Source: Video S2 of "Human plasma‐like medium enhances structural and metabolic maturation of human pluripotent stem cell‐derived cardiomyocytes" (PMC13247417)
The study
The authors differentiate human pluripotent stem cells into cardiomyocytes, then culture them from Day 16 to Day 30 in different basal media. They compare human plasma-like medium (HPLM, with metabolites and ions at adult human plasma concentrations) with RPMI at matched 5 mM glucose, both with B27 supplement, and test how the medium affects the cells' state.

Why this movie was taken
It is the representative contractility recording for Day 30 cardiomyocytes kept in HPLM/B27; a companion movie shows the RPMI condition. Single panel, label-free phase contrast, 20x objective, no fluorescent marker. The methods give 50 frames per second for 20 s for these recordings, but the file has only about 234 distinct frames out of 1011, so its playback timing is uncertain. No clock or scale bar. The cell line is not stated (H9, IMR90-4 or WTC11). Such videos were analysed with MUSCLEMOTION software for beat rate and contraction amplitude.

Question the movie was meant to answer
Do the cells contract spontaneously in this medium, and if so, how often and how strongly?

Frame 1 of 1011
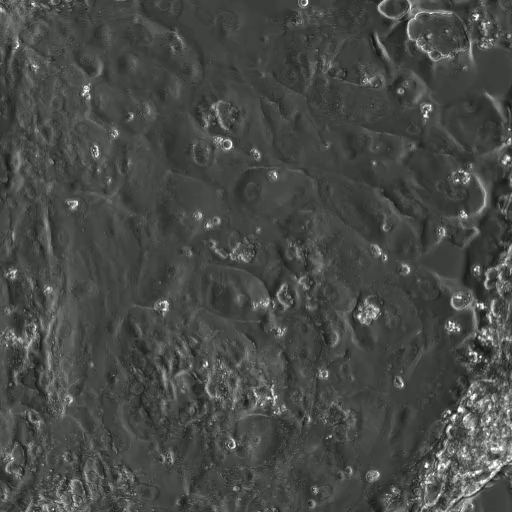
By Day 30 these human pluripotent stem cell-derived cardiomyocytes form a mixed culture. Broad, thinly spread cells make up most of the sheet, some with faint round nuclei, and a thick, phase-bright mass of piled-up cells borders it on one side, probably a dense cardiomyocyte aggregate. Without a marker, the flat cells could be spread cardiomyocytes or non-myocytes that came through differentiation; only their movement will help separate them, and a passive cell can be tugged by a beating neighbour.

Stem cell-derived cardiomyocytes are typically immature and can pace themselves: pacemaker current, weak inward-rectifier current and sarcoplasmic reticulum calcium cycling bring the membrane to threshold. Calcium entry then triggers further release, calcium binds troponin C and myosin pulls on actin, while gap junctions spread the excitation. HPLM could alter this through its metabolites and ions; its calcium is several-fold higher than RPMI's, so rate and force may reflect ionic supply as well as cell state.

The sheet is attached and largely continuous, with a few cell-free gaps near the dense mass. Scattered refractile bodies and granular clumps are probably dead or rounded cells. One frame cannot show whether the tissue is relaxed or contracting, so it serves only as a positional reference.

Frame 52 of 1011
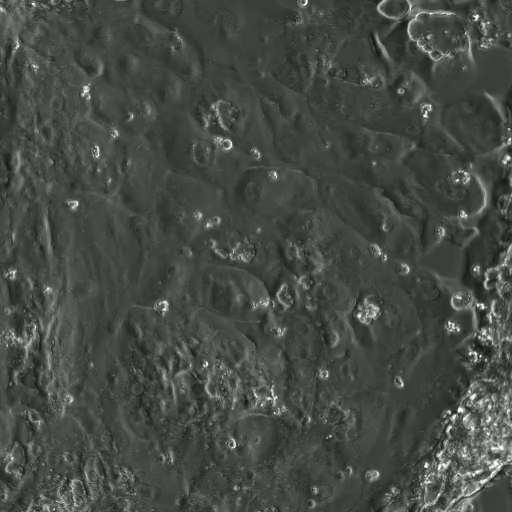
One small group of cells contracts by itself in this interval while the rest of the culture rests. Around frame 33 a compact, phase-bright island with a beaded margin, beside the large cell-free gap, draws inward from all sides. It loses roughly 6% of its area within about ten frames, while the flat sheet and the dense mass stay still. Only in the last frame or two does the sheet begin to move.

Passive pulling by neighbours would shift or stretch the island; even inward shrinkage amid motionless neighbours is better explained by its own shortening. The island therefore probably contains cardiomyocytes that reached threshold alone: calcium entry triggers further release, calcium binds troponin C and myosin draws the actin in. It may be one large cell or a tight cluster.

The stillness of the sheet shows that this excitation did not immediately take over the other cells, perhaps because the gap leaves the island poorly coupled to them. The sheet's resting cells presumably have low cytosolic calcium and few attached myosin heads. Whether they and the dense mass can beat is still untested.

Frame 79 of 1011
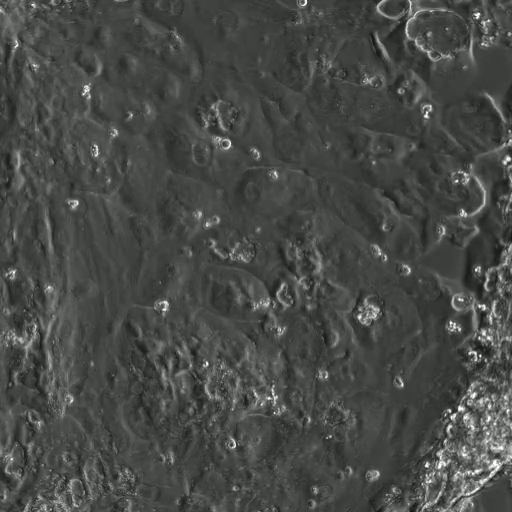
The whole field contracts in this interval, including the flat sheet and the dense mass. Movement starts within about two frames of frame 51 almost everywhere, builds to a peak near frame 75 and is just beginning to reverse at frame 79. Such near-simultaneous onset across separate regions fits an excitation carried quickly through gap junctions; a slow pull from one point or non-muscle actomyosin tension would not start everywhere at once.

Cells move in different directions, as expected when calcium-activated myosin shortens many cells that are fixed to the dish and to each other. Most cells shift only about 0.1% of the field width, while the dense mass and the cells beside the gaps move two to four times as far. Firm attachment probably makes the flat cells' contraction nearly isometric. A fold beside the granular clump brightens and then starts to fade, showing the thin sheet buckling or thickening there.

The island that shortened first is now stretched by about 6% in area. Having begun to relax, it is probably pulled outward by its contracting surroundings. Active and tugged cells within the sheet still cannot be told apart.

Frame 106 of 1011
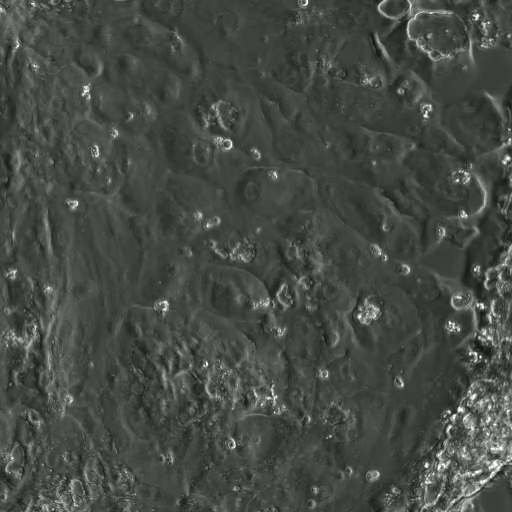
The culture relaxes from its first whole-field contraction and is at rest again by frame 106. The return is fastest around frames 81 to 93 and nearly complete by about frame 97; cells mid-sheet, beside the gaps and in the dense mass retrace almost the whole of their earlier displacement. The fold by the granular clump has vanished, and the stretched island has come back to its resting size.

From onset to rest the contraction takes about 45 frames, or roughly 0.9 s if playback is 50 frames per second, which suits a stem cell-derived cardiomyocyte twitch. In relaxing cardiomyocytes generally, SERCA returns calcium to the sarcoplasmic reticulum and the sodium-calcium exchanger removes the rest, so troponin C releases calcium and myosin detaches. Titin, matrix and stretched neighbours then spring back.

The near-complete return means that the deformation was elastic and no attachment gave way. The dense mass recovers with the sheet, so it takes part in the beat, although being pulled could still explain some of its motion. One beat gives a duration but no rate.

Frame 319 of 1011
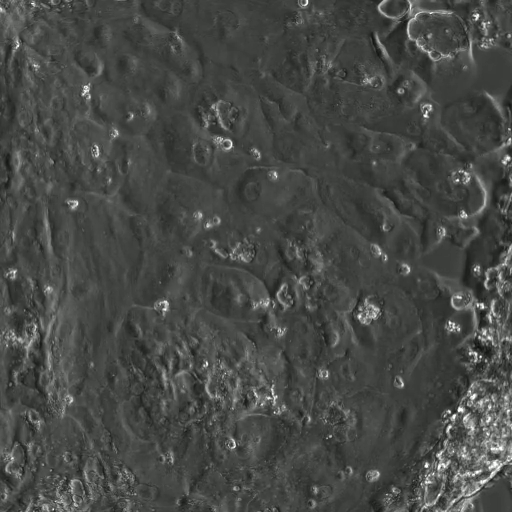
The culture beats twice more in this interval and is fully relaxed at frame 319. Whole-field contractions begin near frames 157 and 263, about 106 frames after one another, as the first of these is after the beat at 51. That is about 28 beats per minute if playback is 50 frames per second. No stimulus is described, so the rhythm is presumably spontaneous.

The bright-edged island again shortens first each time, about 20 frames before the sheet, and is then stretched when the sheet contracts. This repeat supports separate activation of the island over a chance movement.

Within a contraction, some cells reverse direction early. Those opposite the dense mass and around the granular clump swing one way for about ten frames and then cross to the other side of their resting position while the tissue near the gaps is still approaching its peak. Neighbouring groups probably develop force at different speeds, so the local tug-of-war changes sides; recoil is less likely because the field has not yet begun to relax.

The sheet, gaps and mass return to the same arrangement, so two more cycles have caused no detachment or lasting shortening.

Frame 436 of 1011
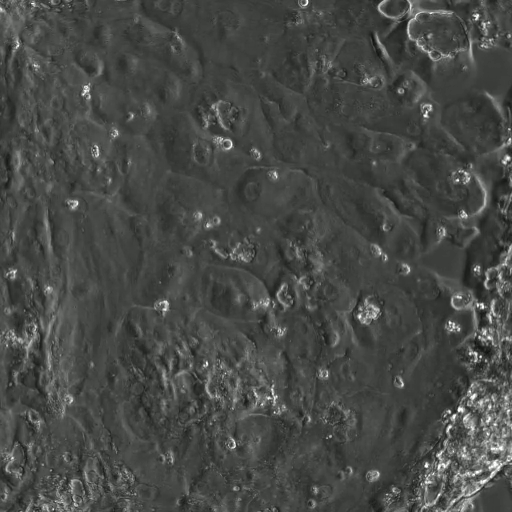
The culture completes one more beat in this interval, and the island beside the gap fires unusually early. The island shortens near frame 335, about 34 frames before the sheet instead of the earlier 20 or so. The sheet and dense mass nevertheless contract on schedule at about frame 368, peak near frame 390 and relax by about frame 411, so both main frames catch rest.

This early beat separates the two rhythms. If the island's excitation triggered the sheet after a fixed conduction delay, the sheet should have moved earlier too. The sheet is therefore probably paced from elsewhere, perhaps outside the field, while the island runs a pacemaker of its own that stays close to the sheet's rate. Weak gap-junction coupling could hold them together, as could the stretch each sheet contraction imposes on the island; cultured cardiomyocytes can be entrained by an oscillating mechanical probe (PMC5797104).

With more time between its own beat and the sheet's, the island recovers further before it is pulled outward. Relaxation is again complete, with no sign of the sustained contracture that calcium overload or ATP depletion can cause.

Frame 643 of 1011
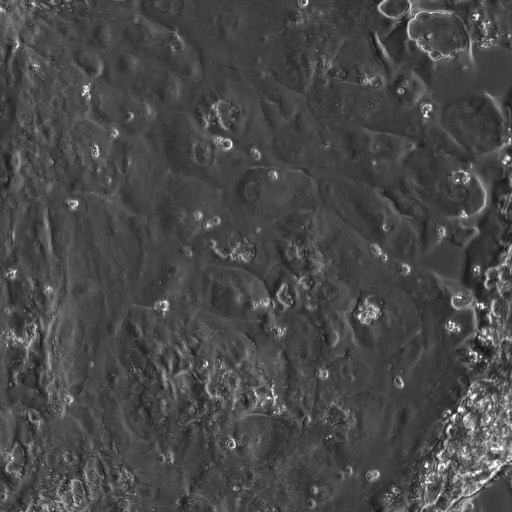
The whole sheet contracts twice in this interval, near frames 475 and 580, and is relaxed at both main frames. The intervals stay at about 105 frames, so the sheet's rhythm is steady.

A short fold beside the granular clump brightens with each contraction and fades within about 25 frames, well before the field has fully relaxed. It appears within a few frames of the sheet's onset, as the clump itself is displaced. The fold therefore belongs to the common beat and does not mark a separate twitching site. Either the cells there shorten and buckle the thin sheet, or their neighbours compress them; its early fading fits the local balance of forces changing while other cells still pull.

The island shortens about 14 frames before the first of these beats and about 25 before the second. Following its very early beat, this shows that its timing wanders while the sheet's hardly does. In models of coupled cardiomyocytes, the more stable cell sets the shared rhythm, not the faster one (PMC5684290); a large, steady sheet could hold an irregular small group near its own rate in that way, though coupling is not shown here.

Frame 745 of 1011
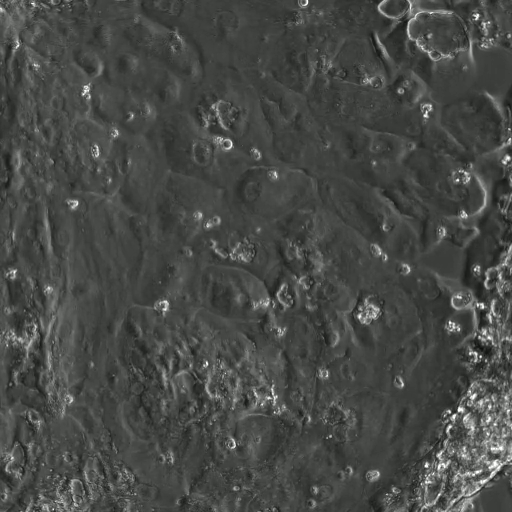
The culture performs one complete beat here and has relaxed again by frame 745. The island beside the gap shortens near frame 663; the sheet and dense mass follow at about frame 685, peak near frame 705 and settle by about frame 727.

The dense mass moves with the field from the start, shifting more than twice as far as a typical flat cell. Its fine texture blurs at the peak and sharpens again afterwards, which suggests that it also moves or thickens in depth. Piled-up cells are less tightly held by the dish than spread ones, so shortening in the mass can become visible movement, whereas flat cells turn more of their force into tension on their attachments. This makes a contractile, cardiomyocyte-containing mass more likely, although the part in view moves largely as a body and pulling by tissue beyond the field is not excluded.

The mass also swings sideways past its resting position late in the beat before settling. Springy recoil would do this, as would surrounding cells that relax later than the mass. The fold by the clump appears and fades with this beat too.

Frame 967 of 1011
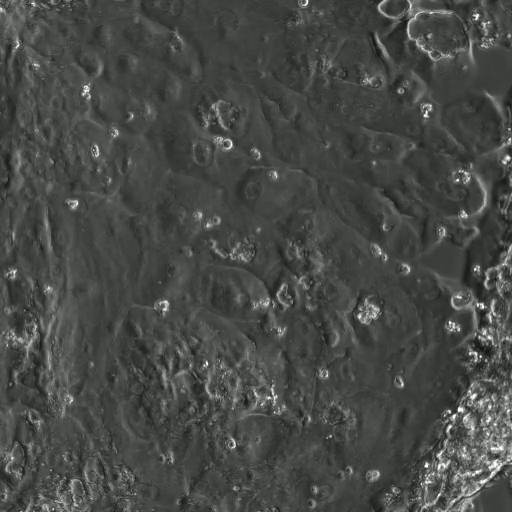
The culture beats twice more, near frames 791 and 896, and lies relaxed at frame 967. The interval is still about 105 frames, and the typical displacement of the sheet matches that of the earlier beats to within about a tenth. There is no alternation between strong and weak beats, no missed beat and no progressive loss of movement.

This constancy means that each rest is long enough for the tissue to reset. In cardiomyocytes generally, calcium is taken back into the sarcoplasmic reticulum and channels recover between beats, and incomplete recovery tends to show as alternating or dropped contractions. At this slow rate these cells have ample time, so the result does not show how they would cope with faster pacing.

The island again shortens by about 6% shortly before each sheet contraction, 17 to 20 frames ahead this time, and is then stretched beyond its resting size. The fold beneath the clump brightens with both beats. Cells, gaps and the border of the dense mass return to the same positions, so there is no contracture or detachment. Motion alone cannot give the force, because the stiffness of the attachments is unknown.

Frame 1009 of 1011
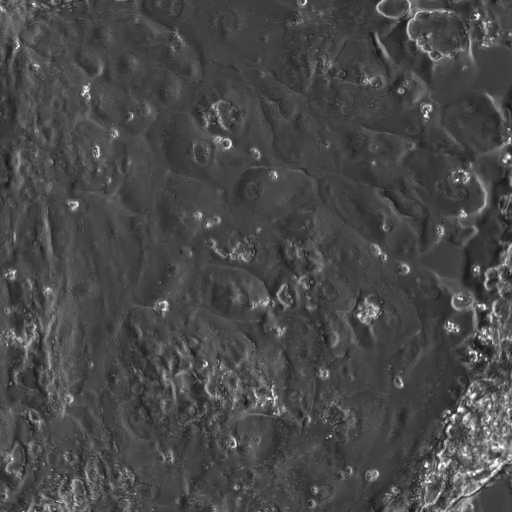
The recording ends as the whole field enters its tenth contraction. The island beside the gap shortens first, near frame 983, and the sheet and dense mass begin to move at about frame 1002, on the rhythm of the earlier beats. By frame 1009 most cells have already reached nearly the displacement of a full beat.

The movement starts together on both sides of the field. Cells along the edge opposite the dense mass are in their first, inward swing, the granular clump has shifted and the fold beneath it is bright, and the island has changed from shrinking to being pulled outward. Shortening over so few frames fits a rapid calcium rise that recruits myosin heads in many cells at once. Relaxation is not recorded for this beat.

Over the recording, the HPLM culture makes nine complete contractions and this tenth onset, all involving the same cells in nearly the same order. The sheet is regular; the island also beats once per cycle but with a variable lead, so at least two pacemaking sites probably exist. Beat timing is clear in frames, its value in seconds depends on the uncertain playback rate, and absolute strength is not measured.

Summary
The Day 30 culture contracts as a regularly paced network that pulls on an anchored sheet. No stimulus is described, so some cardiomyocytes probably reach threshold by themselves. Calcium entry and release then activate myosin, and excitation, helped by mechanical pull, involves nearly the whole field within about two frames. Nine complete beats start near frames 51, 157, 263, 368, 475, 580, 685, 791 and 896, and a tenth near 1002. Each lasts about 36 frames at half height and 45 from onset to rest, followed by about 60 frames of stillness.

A small phase-bright island beside the large gap has its own sequence. Before every sheet beat it shortens alone by about 6% in area, with a lead that varies from about 14 to 34 frames, and the sheet's contraction then stretches it. The dense mass moves with every sheet beat, more than twice as far as a typical flat cell. Frame 79 lies just past the first peak, 1009 catches a rising contraction, and the other late frames described fall at rest. The tissue returns to nearly the same position each time, without contracture or detachment.

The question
The movie largely answers whether and how often the cells beat. Contraction is clear in all ten cycles, at intervals of 105 to 106 frames. That it is spontaneous rests on no pacing being described. If playback is the nominal 50 frames per second, the interval is about 2.1 s, or roughly 28 beats per minute, and each beat lasts about 0.7 s at half height. The image keeps changing throughout each beat and is nearly still mainly in the rests, so the beat shape is well sampled even though the absolute time scale is unconfirmed.

Strength is answered only in relative terms: displacement hardly varies from beat to beat, but there is no scale bar or force measurement. Motion amplitude has tracked force in engineered tissues where pole deflection gives the force (PMC5805275), which is not the case here. The companion RPMI recording also beats regularly, about every 92 frames, with contractions of about 41 frames at half height. At equal playback rates the HPLM field is therefore slightly slower and its contractions slightly shorter, but one field per medium cannot show an effect of HPLM.

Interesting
First, the island always beats before the sheet, but not by a fixed delay. When it fired 34 frames early, the sheet kept its schedule, so the island is probably a second pacemaker entrained to the sheet and not the sheet's trigger. Weak electrical coupling or the stretch at every sheet beat could entrain it; mechanical entrainment is known in cultured cardiomyocytes (PMC5797104). I am confident of the order and variable lead, and unsure of the coupling. Calcium imaging of both sites, with gap-junction block or cutting the contact between them, would separate these.

Second, cells opposite the mass and around the granular clump move one way, then cross their resting position while tissue near the gaps is still nearing its peak. Neighbouring groups probably develop force at different speeds and pull against each other. The mass crosses its resting position only late in the beat, where recoil is equally possible. Fast voltage or calcium imaging with traction mapping would test this.

Third, the sheet's intervals are almost constant, with long rests. One dominant, stable pacemaker site may entrain the field; in models of coupled cardiomyocytes the steadier cell sets the rhythm (PMC5684290). Its slow rate could reflect reduced automaticity or the medium's ions. Regularity is certain, the mechanism is not. Calcium-matched RPMI and pacemaker-current block with ivabradine would test it. Troponin T and α-actinin staining would show which flat cells, and which parts of the mass, contract themselves.

